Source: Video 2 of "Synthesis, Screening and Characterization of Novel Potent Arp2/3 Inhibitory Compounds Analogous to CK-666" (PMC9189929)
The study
The Arp2/3 complex polymerizes branched actin networks, which drive lamellipodial protrusions. The authors tested compounds structurally related to CK-666, a widely used Arp2/3 inhibitor, in several cell, biochemical and embryo assays.

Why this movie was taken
It is the wound healing assay, used for direct observation of cell migration. B16-F1 mouse melanoma cells were grown to confluence on laminin, scratched with a pipette tip, washed, and given medium containing a compound. Phase contrast, 10X air objective, no fluorescent marker. Six panels, labelled with compound and dose. Top row, left to right: CK-689 (inactive control) 100 µM, compound 59 at 25 µM, compound 15 at 25 µM. Bottom row: CK-666 100 µM, compound 69 at 25 µM, compound 71 at 25 µM. One frame every 30 min, 37 frames, 18 h in total; clock at top right (hours:minutes). Scale bar 100 µm (bottom right).

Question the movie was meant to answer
How do the cells in each panel look and behave over time, and what happens to the cell-free gap under each compound?

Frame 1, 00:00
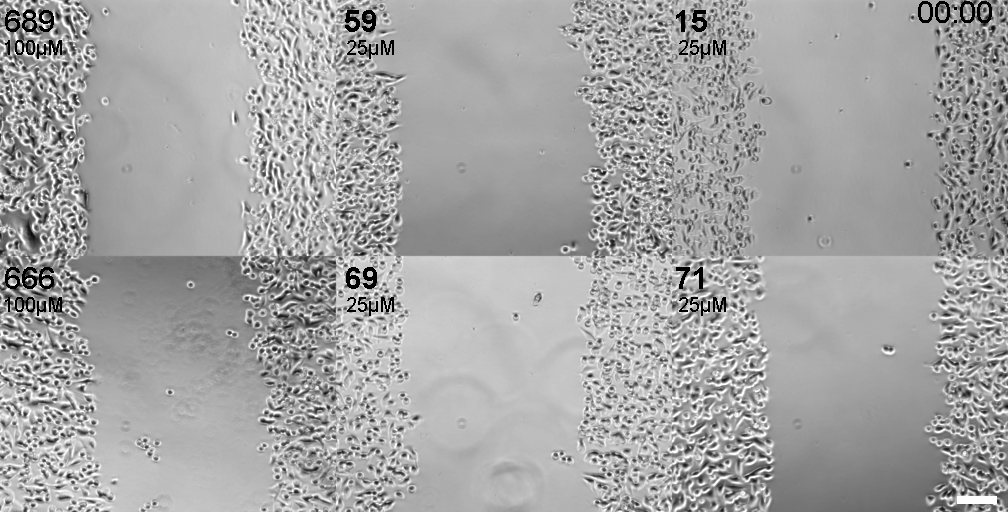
B16-F1 melanoma cells migrate largely as individuals, so this wound will close, if it does, by many cells crawling into the space rather than by a tightly joined sheet advancing as one. On laminin, these cells are known to move with broad, flat lamellipodia: Rac activates the WAVE complex, WAVE activates Arp2/3, and the branched actin it nucleates pushes the front membrane forward while integrin adhesions grip the substrate and myosin helps retract the rear. CK-666 holds Arp2/3 in its inactive state; CK-689 is its inactive relative, so its panel sets the normal rate. CK-666 need not silence every complex: with purified proteins it blocks branching by ArpC1A-containing complexes but not by ArpC1B-containing ones (PMC11316031). The four analogs, at a quarter of the dose, are tested for whether they slow the cells as CK-666 should. Division can also help fill a gap, and toxicity can keep one open, so cell shape and survival matter as much as width.

At this point no wound response is visible. The scratch has left bare lanes from about 390 µm (CK-689) to about 470 µm (compound 59) wide, with abrupt margins and only a few stray, mostly rounded cells inside. Many margin cells in every panel are compact and phase-bright, with some spindle-shaped, and none shows an obvious broad lamellipodium, probably reflecting recent scraping and washing. The starting widths differ, and CK-666 has several strays already in its gap, so each gap is best judged against its own beginning.

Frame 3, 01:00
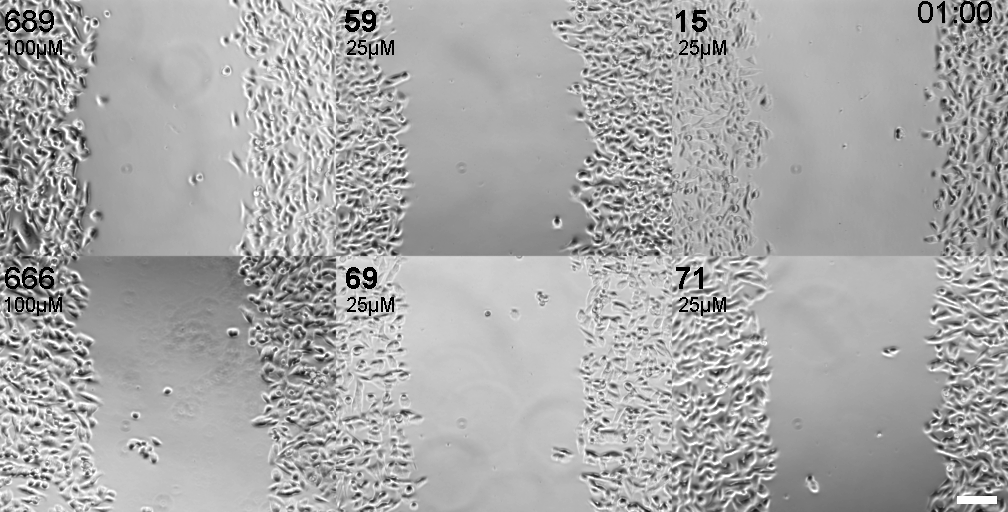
The cells are re-spreading on laminin before they migrate in earnest. Across the panels, many of the compact, phase-bright cells of the first frame have flattened and become spindle-shaped or angular, much of it within the first half hour. This fits recovery from the scrape and wash, with integrins re-engaging laminin and actin pushing the cell border outward. Compound 69 shows it clearly, going from many small rounded cells to stretched ones.

Cells in CK-666 elongate too, so this early shape change does not separate inhibitor from control. That is not surprising: fibroblasts that have lost Arp3 still spread efficiently, using filopodia instead of lamellipodia (PMC7882613). Lamellipodia cannot be judged reliably at this magnification.

Most gaps have narrowed by only about 5–30 µm, as margin cells tilt or poke outward by roughly a cell length at most. Compound 59 has gained most, about 30–40 µm, partly because its many rounded edge cells flatten outward. The rounded pair newly inside the CK-689 gap lies too far from the margin to have crawled there, and probably drifted in as loose cells. No drug effect on closure is visible yet.

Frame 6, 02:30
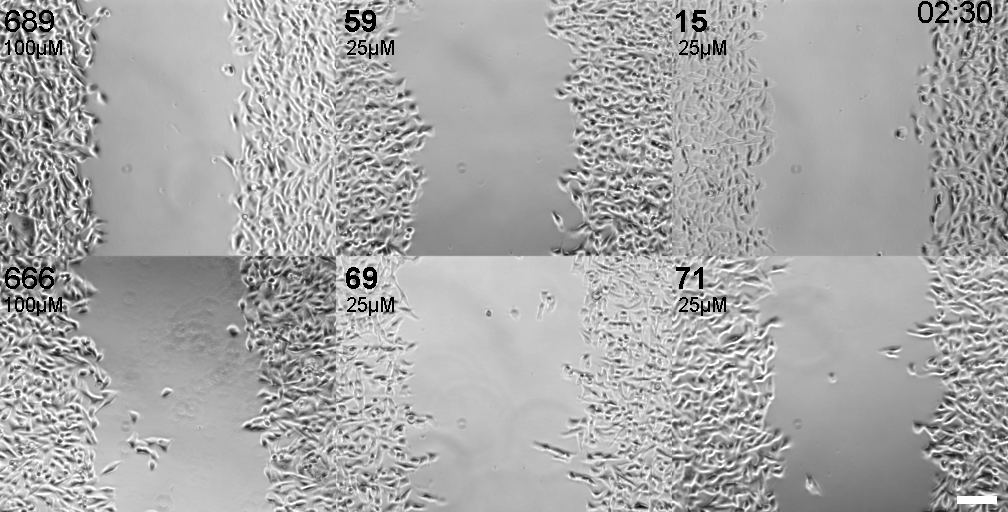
The cells have begun to enter the gaps, slowly and unevenly, with individual margin cells pushing ahead of their neighbours as expected for loosely connected melanoma cells. The front bulges about 50 µm locally in compound 59. In compounds 69 and 71, spindle-shaped cells point into the space, and a few lead the margin by about a cell length. These cells have probably polarized toward free laminin, where protrusion is not blocked by neighbours.

Over these 1.5 h the gaps narrow by roughly 20–40 µm in CK-689 and CK-666 alike, and by about 50 µm in compound 59, so no inhibitor effect can be ranked yet. Many CK-689 margin cells still lie along the wound. In CK-666, the stray clump inside the gap has opened into elongated, attached cells, showing that they are alive and can still adhere and extend. That does not test Arp2/3 inhibition, since elongation can rely on other actin assembly.

The rounded pair in the CK-689 gap was gone by 01:30, as expected for cells that had not attached.

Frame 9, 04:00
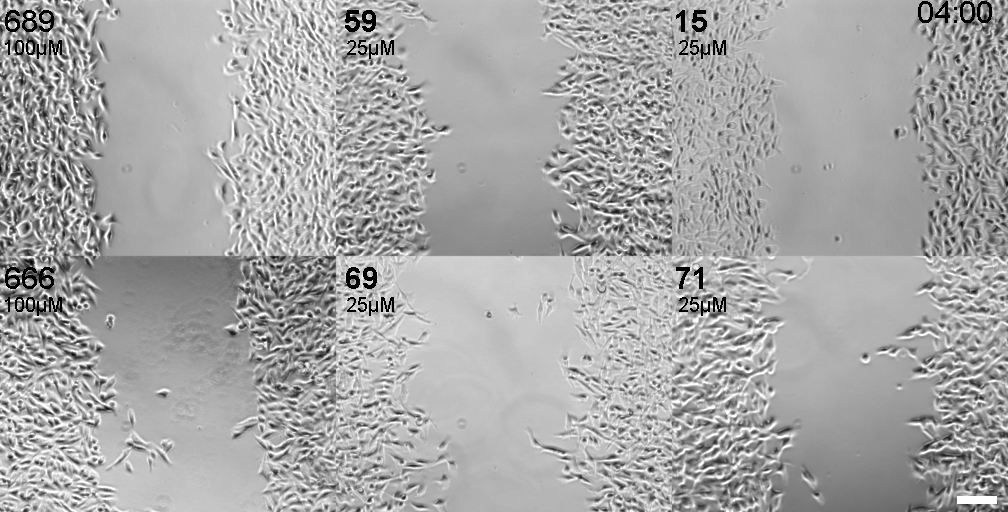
The cells keep crawling into the gaps, and CK-689 is now contributing more clearly. Both of its margins have moved in by roughly 20 µm in 1.5 h, and on one side a lone spindle-shaped leader has become a small group angled into the space. Cells just behind the edge have probably polarized toward the laminin their neighbours vacated, although many others still lie along the wound.

Compound 59 advances at least as far. Compound 15 narrows its gap by about 20–30 µm with a fairly even edge, much the same as CK-666. In 71, an isolated cell that was ahead of one margin from the start is now joined by a loose file reaching back to the front, consistent with cells moving out to meet it. A round cell lying farther out appears only at 03:00, so it probably settled there rather than crawled. Compound 69 also sends out long single cells.

CK-666 margins gain about 20–30 µm in all, against 40–50 µm in CK-689, and its stray cells keep rearranging their elongated shapes with little net travel. That would fit weakened Arp2/3-driven protrusion, but the difference over one interval is still too small to call. No panel shows widespread rounding or loss, so overt toxicity is not evident.

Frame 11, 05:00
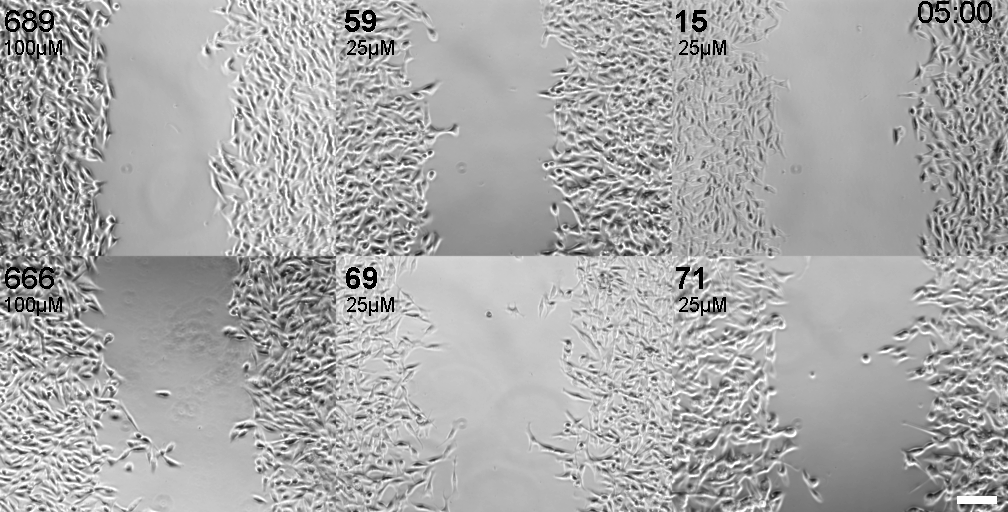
The cells are still in slow, steady crawling, and CK-666 takes as full a part as the control. Both gaps narrow by about 20 µm in this hour. The CK-666 margin opposite the stray group has moved in, and a long, thin cell now reaches from the other margin to the strays, so some bare laminin is being bridged by cells already there. In CK-689 many edge cells still lie along the wound. The hint of slower CK-666 margins at 04:00 is therefore not supported by the average gap; only its upper part, away from the strays, is somewhat wider than in the control. Formins or residual Arp2/3 activity may be enough for this modest movement.

In compound 59, a leader stretches on a narrow stalk with a wider front, probably protruding before its rear lets go. In 69, long cells ahead of the edge turn partly along it, so motility need not mean closure. Compounds 15 and 71 change least, by about 10 µm, and 71's leading file makes little net progress.

A large rounded cell in the CK-689 sheet, seen at 04:00 and 04:30, is no longer evident by 05:00; it may have been in mitosis, but daughters cannot be traced.

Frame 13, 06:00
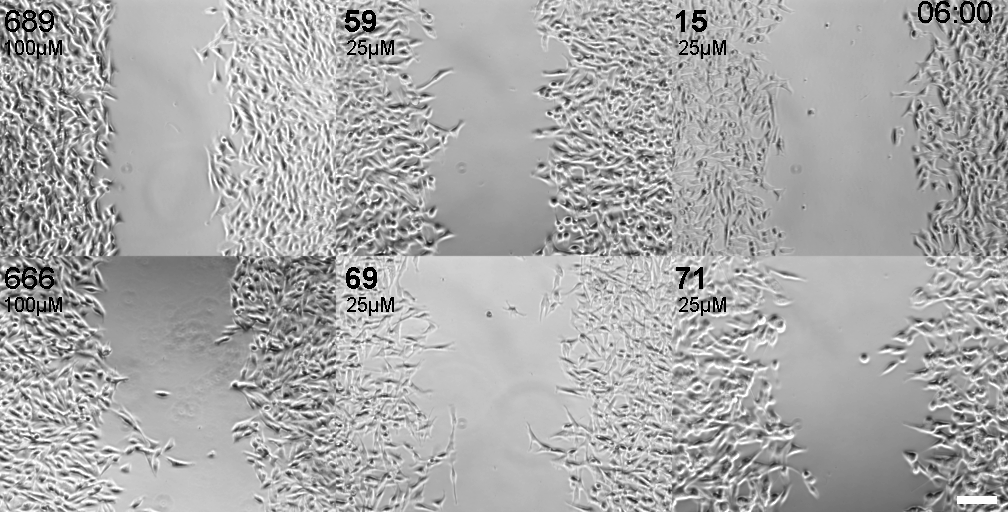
The control cells now advance by filling in behind their leaders. In CK-689, a stretch of margin that had lagged moves in by roughly 30–40 µm and the edge becomes more even, while cells on the opposite side close up behind the angled leading group, whose tip barely advances. Cells behind the edge have probably polarized into newly available space. A few rounded cells at the lagging edge give way to angular ones, from respreading or perhaps completed division.

CK-666 advances less uniformly: its upper margins move only about 10 µm, while lower down stray cells stretch and spread further across the gap. Its upper gap is now about 320 µm wide, against about 260 µm in the control, from similar starts. This hints at slower front movement, compatible with reduced branched-actin protrusion, which the strays partly hide lower down.

In compound 59, the stalked leader's tip reaches about 15 µm farther but its stalk still holds, and a neighbouring spindle swings out beside it on its own thin tail: protrusion is running ahead of rear release. Compound 15 narrows by a little under 20 µm, about as much as CK-666; 69 and 71 mostly reshape edge cells. The rounded cell ahead of 71's file stays put, so that file is not pulling steadily forward.

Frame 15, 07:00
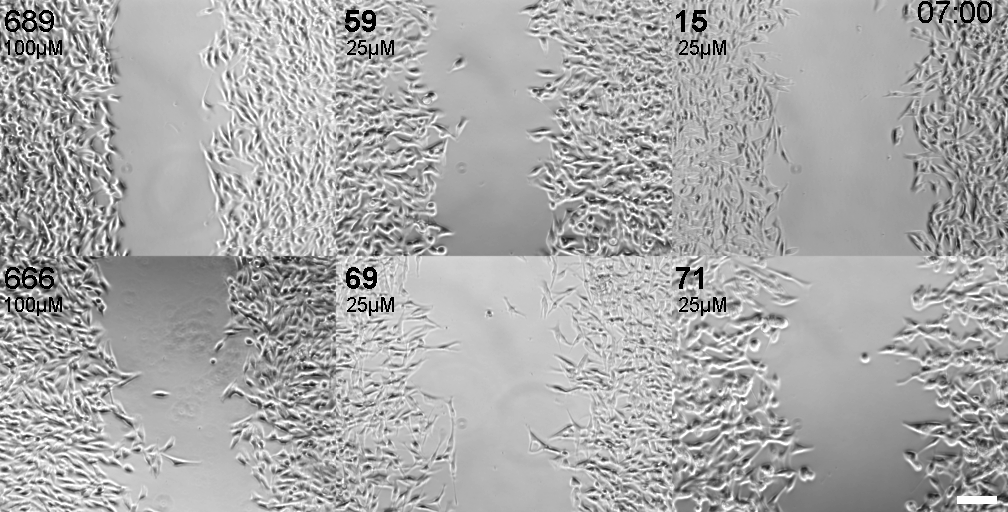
The control front keeps advancing, and its cells separate as they go. The CK-689 gap narrows by about 25 µm in this hour with both margins contributing; the tip of the angled group gains little and cells beside it catch up. Small bare openings appear just behind both edges, so leaders probably outpace followers across weak cell–cell contacts; closure here is not a rigid sheet being pushed forward.

In compound 59, the spindle beside the stalked leader thins its tail, lets go of the margin and lies about 35 µm farther in as a compact, separate cell, completing protrusion and rear retraction in one cell. Its compact shape could be a pause after release or rounding of another cause.

CK-666 still advances locally. A long cell reaches farther in from the middle of one margin, but the upper edges change only slightly. A few rounded cells there could be dividing or losing adhesion.

In 71, cells fill in behind the file, but its rounded outlier stays put and the gap, about 310 µm, is no longer narrowing. Compound 69 sends out longer spindles, and 15 narrows by about 15–20 µm, close to CK-666.

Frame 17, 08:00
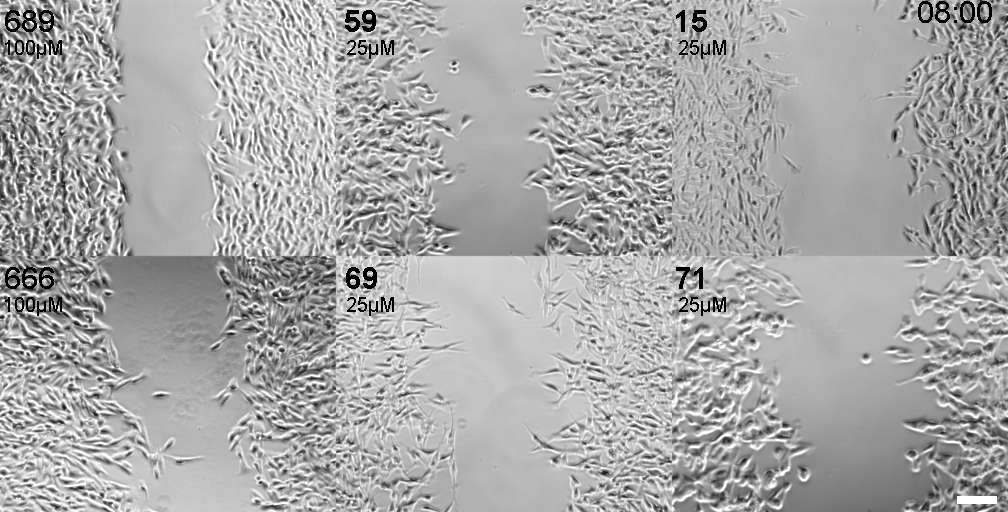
The cells now add to the gap by dividing as well as crawling. In compound 59, the leader that broke free earlier shortens, and by 08:00 two small, phase-bright round cells sit in its place. That is most likely mitosis, with daughters not yet respread, and suggests this cell can still divide at this dose. The stalked leader lower down also comes away from the same margin.

The CK-689 cells mainly consolidate. Openings behind one edge largely close, while on the other side a long-tailed edge cell retracts its tail and turns a thin process into the gap. The front itself advances only about 15 µm, so followers are catching up with leaders.

CK-666 gains as much as the control in this hour. Some rounded cells ahead of one margin give way to elongated ones, favouring respreading or division over death, and cells fill in behind the strays. Its upper gap, about 280 µm, remains wider than the control's 220 µm or so.

Compound 69 extends longer spindles, and 15 now sends single cells off its margin. In 71, the round outlier remains stationary, more cells in the sheet round up, and a bare patch opens behind one edge: the first sign that its stalled front is not simply slow, but losing cohesion or adhesion.

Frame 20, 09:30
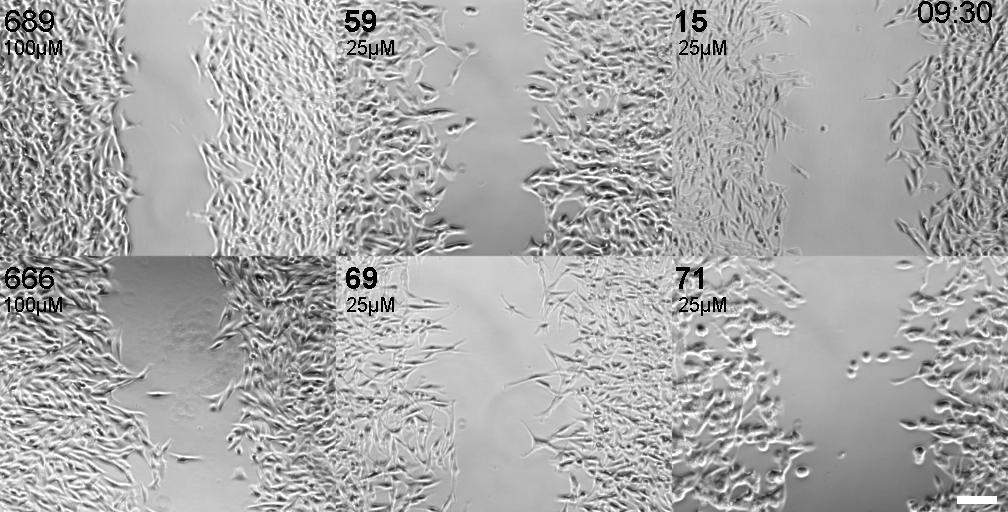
The control front keeps closing by brief, local protrusions. In CK-689, edge cells on both sides push small tips into the gap, one cell beside the edge becomes angular with thin processes, and the gap narrows by about 30 µm in 1.5 h, its usual pace.

In compound 59, the small round pair separates into two bodies that elongate or flatten, supporting mitosis followed by respreading. A long cell from the margin reaches out and meets one of them.

Compound 69 cells protrude strongly ahead of their sheet: a spindle stretches roughly 60–70 µm beyond its earlier reach. Compound 15 narrows by about 15–20 µm, slower than control but no slower than CK-666, and a single cell moves clear of its margin.

In 71, the stationary round outlier becomes part of a beaded row of rounded cells leading to the front. The row could arise from division, loosely attached margin cells, or drifting cells settling, since loose bodies pass through at 08:30 and an extra pair appears farther out. More rounded cells and wider bare patches within the sheet also point to weakening adhesion.

CK-666 keeps elongated strays while its upper edges barely move, leaving about 275 µm there; a round cell seen only at 08:30 was probably floating.

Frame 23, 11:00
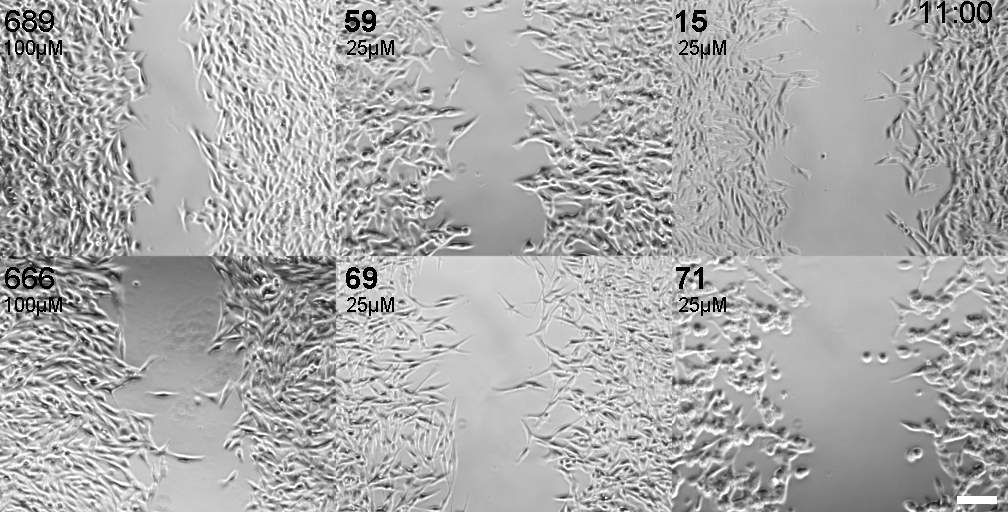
The control cells keep crawling inward, and one shows the clearest protrusive front yet. A CK-689 edge cell spreads into a T shape, broad in front with a narrow stalk back to its neighbours, as expected if actin assembly widens the leading edge before the rear releases; this could be lamellipodial, but the magnification cannot settle it. Opposite, followers fill in between leaders and that margin gains roughly 20–30 µm. The whole gap narrows by about 40 µm in 1.5 h.

CK-666's upper margin moves in by about 20–30 µm along one side, with cells flattening along the edge, so its earlier lag was not a lasting arrest; but its gap as a whole loses only about half as much as the control's. Its strays stretch into long spindles across the gap.

Compound 59 is slowing: one leader re-elongates after being compact, but its gap loses only about 10–20 µm while bare patches open in the sheet behind. Compound 69's long spindle separates from its margin. Compound 15 narrows at the same slow rate as CK-666.

In 71, the beaded row dwindles to an isolated pair and more cells within the sheet round up while the front gains nothing. This favours loosening adhesion or toxicity over productive migration; rounding alone does not prove death.

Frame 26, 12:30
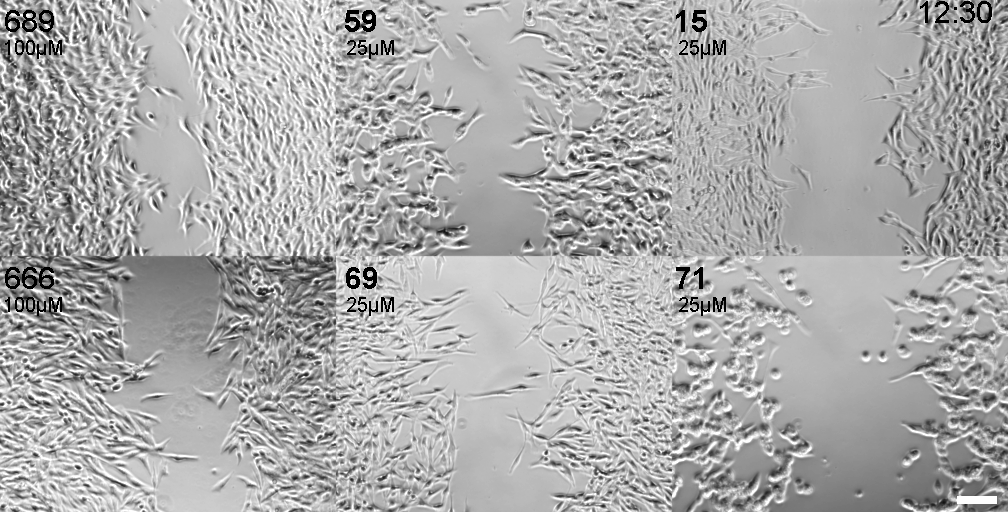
The control cells are now closing on each other through individual leaders. In CK-689, one cell pushes out of a margin at 11:30 and lies stretched, almost free of it, by 12:30. Just beyond it, leaders on opposite sides come within roughly 60–80 µm. The T-shaped cell gains almost nothing, however, and reshapes along the wound, so its broad front did not become steady travel. The gap has fallen to about 100 µm on average.

CK-666's upper edges creep in by only about 10–20 µm, with cells lying along them and about 230 µm still bare, while a spindle lower down lengthens into the gap. Slow movement by edge cells that mostly face along the wound fits weak protrusion, though crowding could align them too.

Compound 69's free spindle stretches until it nearly bridges the gap, again by elongation more than front advance, and a compound 59 leader extends by about 40–50 µm. Compound 15 narrows by about 20 µm, similar to CK-666.

In 71, rounding continues and the sheet opens into clumps and beaded strands without moving forward, strengthening the case for lost adhesion or toxicity.

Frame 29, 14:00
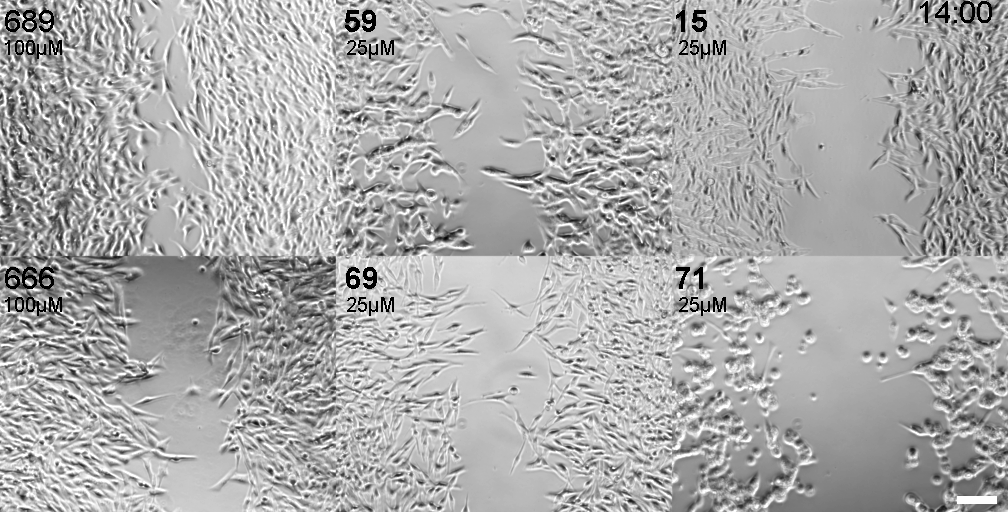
The control cells have now met across the wound. In CK-689, a leader from each margin stretches toward the other, and by 13:30 they touch. By 14:00 a second group has nearly reached the opposite edge lower down, so the remaining laminin is split into pockets. Individual leaders make these bridges while much of the margin lags, as expected for loosely connected cells.

CK-666's upper edges gain little and still leave roughly 210–240 µm of bare space between them, and its lower spindles gain about 20 µm. With the control bridging, this lag looks more like a real difference in migration, fitting reduced branched-actin protrusion; fibroblasts that lose Arp3 likewise spread well but fail to close wounds that controls close in about 18 h (PMC7882613). Starting widths and local variation still matter.

Compound 59's long leader extends another 40–50 µm, coming within about 40 µm of the opposite cells. Compound 69's spindle reaches the opposite margin at 13:00; a long thin process still spans the gap at 14:00, with a cell rounded up at its rear, which may be entering mitosis. Compound 15 stays wide open, near 240 µm.

In 71, more strands break into separate round cells, some with thin processes that are probably remnants of retraction, supporting adhesion loss or toxicity.

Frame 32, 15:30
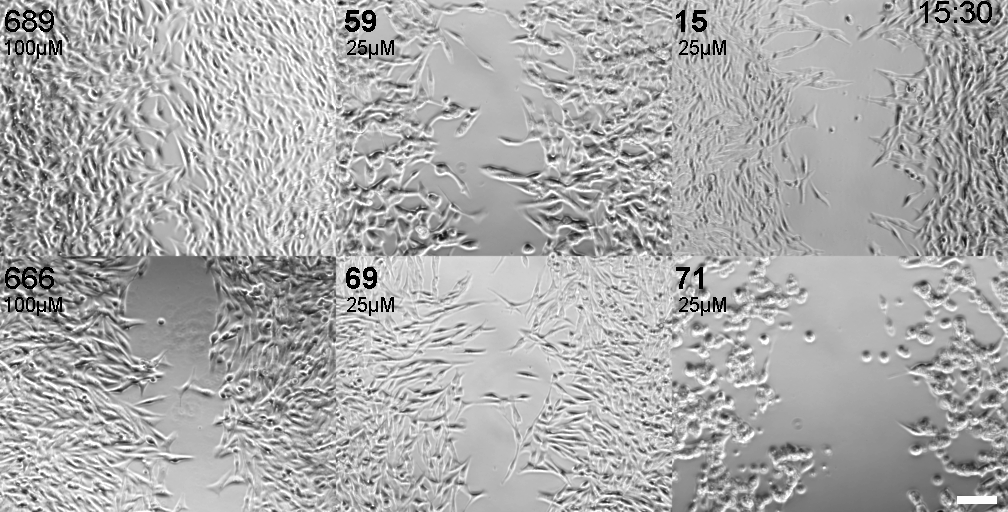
The control wound is now sealing by contact from both sides. In CK-689 the upper bridge is reinforced, the lower group reaches the opposite cells, and neighbours fill the spaces between them, leaving laminin pockets mostly about 50 µm wide or less. Each contact shortens the distance the next cells must crawl.

CK-666's upper gap stays about 220 µm wide. Its edge cells stretch along the wound in smooth, concave arcs, probably held by contractile actin bundles with little protrusion to oppose them. Lower down, a thin cell spreads near the far margin, so motility is not abolished.

Compound 59's leader stalls short of the opposite cells. In 69, the rounded cell becomes a close pair at 14:30 and two elongated cells by 15:00, most likely a division, lying beside the long process that keeps spanning the gap. Compound 15 sends thin processes across its upper gap, but is otherwise still wide open.

In 71, a loop of beaded cells at one edge pulls together into a dense clump by 15:30 and a long process elsewhere shortens. Cells that still contract but no longer hold the laminin would behave this way, consistent with continued adhesion loss or toxicity.

